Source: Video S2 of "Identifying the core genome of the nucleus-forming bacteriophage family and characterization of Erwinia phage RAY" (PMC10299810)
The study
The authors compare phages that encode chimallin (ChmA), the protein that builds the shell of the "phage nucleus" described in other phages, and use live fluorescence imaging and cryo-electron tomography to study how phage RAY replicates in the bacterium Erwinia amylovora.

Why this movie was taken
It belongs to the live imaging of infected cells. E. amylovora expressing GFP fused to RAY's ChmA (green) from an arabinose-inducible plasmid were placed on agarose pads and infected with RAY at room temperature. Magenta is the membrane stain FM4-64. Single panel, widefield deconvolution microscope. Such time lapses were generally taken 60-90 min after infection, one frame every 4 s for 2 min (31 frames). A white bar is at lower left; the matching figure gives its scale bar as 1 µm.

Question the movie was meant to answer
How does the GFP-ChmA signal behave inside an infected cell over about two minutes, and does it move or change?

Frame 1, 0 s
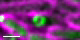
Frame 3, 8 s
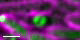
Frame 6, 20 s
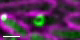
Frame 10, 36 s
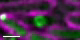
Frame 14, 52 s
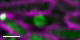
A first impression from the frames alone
A burst of one-way, clockwise turning of the RAY shell, followed by rest. Seen: between 8 and 20 s the two opposite bright GFP-ChmA patches swing clockwise together, from facing along the cell to facing across it. To about 32-36 s the dimmest stretch of rim keeps advancing in the same sense, while the surrounding envelopes do not turn. From 72 to 120 s one patch holds its flank. Known: PhuZ filaments turn the shell in related phages, and RAY shells were reported to rotate only rarely (PMC12908238, cited in the notes). Inference: turning in RAY may come in bursts, with filament pushing that engages and lapses, so short recordings of resting shells would be scored as non-rotating and make rotation look rarer than it is. The shell is only about a dozen pixels across, this is one cell, and an unbroken direction over seven steps is suggestive but does not prove a motor.

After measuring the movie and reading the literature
Phage compartment turns briefly, then stops
Inside one infected bacterium, the round protein shell around a virus's DNA turns clockwise by about half a turn in roughly 25 seconds and later sits still, which is the rotation the authors already show from this same movie.

What cannot be tested comes first. This is one turning episode in one shell of one cell. No other movie has a labelled shell, PhuZ is not labelled, and raw data are not available. The motor and any general rule of bursts are therefore untested.

The turn itself is real. Unwrapping the GFP-ChmA rim into an angle-time plot shows its dimmest stretch moving clockwise from 245° at 8 s to 60° at 32 s without reversing, 7.7° per second. Until 20 s the two opposite bright patches move with it. Rotating an early profile by the measured angle makes it match a later one well (0.74 to 0.89, against -0.40 to -0.84 unrotated, for pairs within 8-24 s). The envelopes do not turn. Changing the assumed centre and radius 300 times leaves the 8-36 s total near -180° (5-95%: -245 to -130). Simulated diffusion rarely gives such a run (P = 0.0008; sign-flip P = 0.016).

Several measurements limit the claim. Seven of 130 sham sites elsewhere in the green channel gave an equally large sum at some time, though none in this window and direction. After about 24 s the pattern is no longer rigid, and estimates over longer gaps disagree by up to 150°. Tumbling out of plane is a fair explanation. From 36 to 68 s the ring is too even to call rest, and at 64-76 s there is a second turn of about 45°. Rest is clear only from about 76 s.

The source paper already contains the event. Figure 3E follows the same dim gap clockwise in this cell, by eye at 16 to 32 s. The text reports 3.7% of 858 nuclei rotating, for 27.7 ± 5.8 s at 10.1 ± 3.2° per second, which agrees with these measurements. Figure 7 even draws two offset PhuZ filaments beside a turning nucleus, at one stage only. But the authors say PhuZ's role is unclear, because rotation was too rare to compare live and dead PhuZ. A relative without PhuZ showed none in 46 cells, an outcome expected about 18% of the time at RAY's rate.

What is left is a thought, not a finding. If all nuclei turned for about 28 s at random times, 3.7% in two-minute recordings would mean roughly one bout per hour (my calculation). The reported duration may be only the time a mark could be followed, and rotation is reportedly commonest at 60 min. One cell cannot decide it.

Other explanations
1. Free rotational diffusion with a lucky run. For: small shell, one cell, sign-flip P only 0.016. Against: diffusion P = 0.0008, burst clustering P = 0.004. About 10-15%.
2. Out-of-plane tumbling or a change of shell height that reshapes the pattern. For: match fails past 24 s, lag estimates disagree there, the hollow fills in at 36-68 s. Against: cannot explain the in-plane turn at 8-24 s. About 60% as a contributor after 24 s, 5% as the whole cause. The 36-68 s 'rest' could be turning about another axis.
3. Patches brightening and fading in place. Against: patches and gap shift together and match at 0.74-0.89 after derotation. Under 5% for 8-24 s, possible later.
4. Drift or whole-cell turning. Against: envelope turns 0°, at most 0.12 px per step; 0 of 180 red sites. Under 2%.
5. Estimator artefact, noise or bleaching. For: 7 of 130 sham green sites. Against: none in the claimed window and direction, gap visible by eye and in Figure 3E. Under 3%.

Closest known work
Nearest: PMC10299810 (source, opened): same cell, same turn, same direction, plus average duration and speed. Left as new: only the later extra turn and rest in this one movie, and the argument about undercounting, neither tested beyond n = 1.
- PMC12908238 (review, passages opened): RAY rotation rarely observed; PhuZ rotates nuclei in related phages, and catalytically dead PhuZ stops it in Pseudomonas phages and Goslar.
- PMC11724907 (Erwinia phage Asesino without PhuZ, opened): no rotation in 46 infections at 60 mpi, read there as support for PhuZ; also says RAY rotation was most often seen at 60 mpi. At RAY's 3.7%, 0 of 46 is expected about 18% of the time (0.963^46, my calculation), so it is a weak control.
- PMC8314001 (review, passages opened): filament ends pushing transversely turn the nucleus.
- PMC4244570 (PhuZ dynamic instability; abstract seen in search only): filaments switch between growth and catastrophe, a possible cause of bouts.
- The original 201φ2-1 and Goslar rotation papers were not found in the searches; their numbers come from the source paper.

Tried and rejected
- First-harmonic phase: unreliable before 12 s, two opposite patches cancel (amplitude 0.02-0.07).
- Second-harmonic axis: jumps back and forth at 24-32 s; the dim gap was used instead.
- Wide cross-correlation search: one 175° flip at 60 s from two-fold ambiguity.
- Summed angles beyond 36 s: rejected as a measure of turning at low contrast.
- The claim of a single burst followed by continuous rest: narrowed, because of the later turn and the unreadable 36-68 s.
- Asesino as a decisive no-PhuZ control: underpowered at RAY's rate.

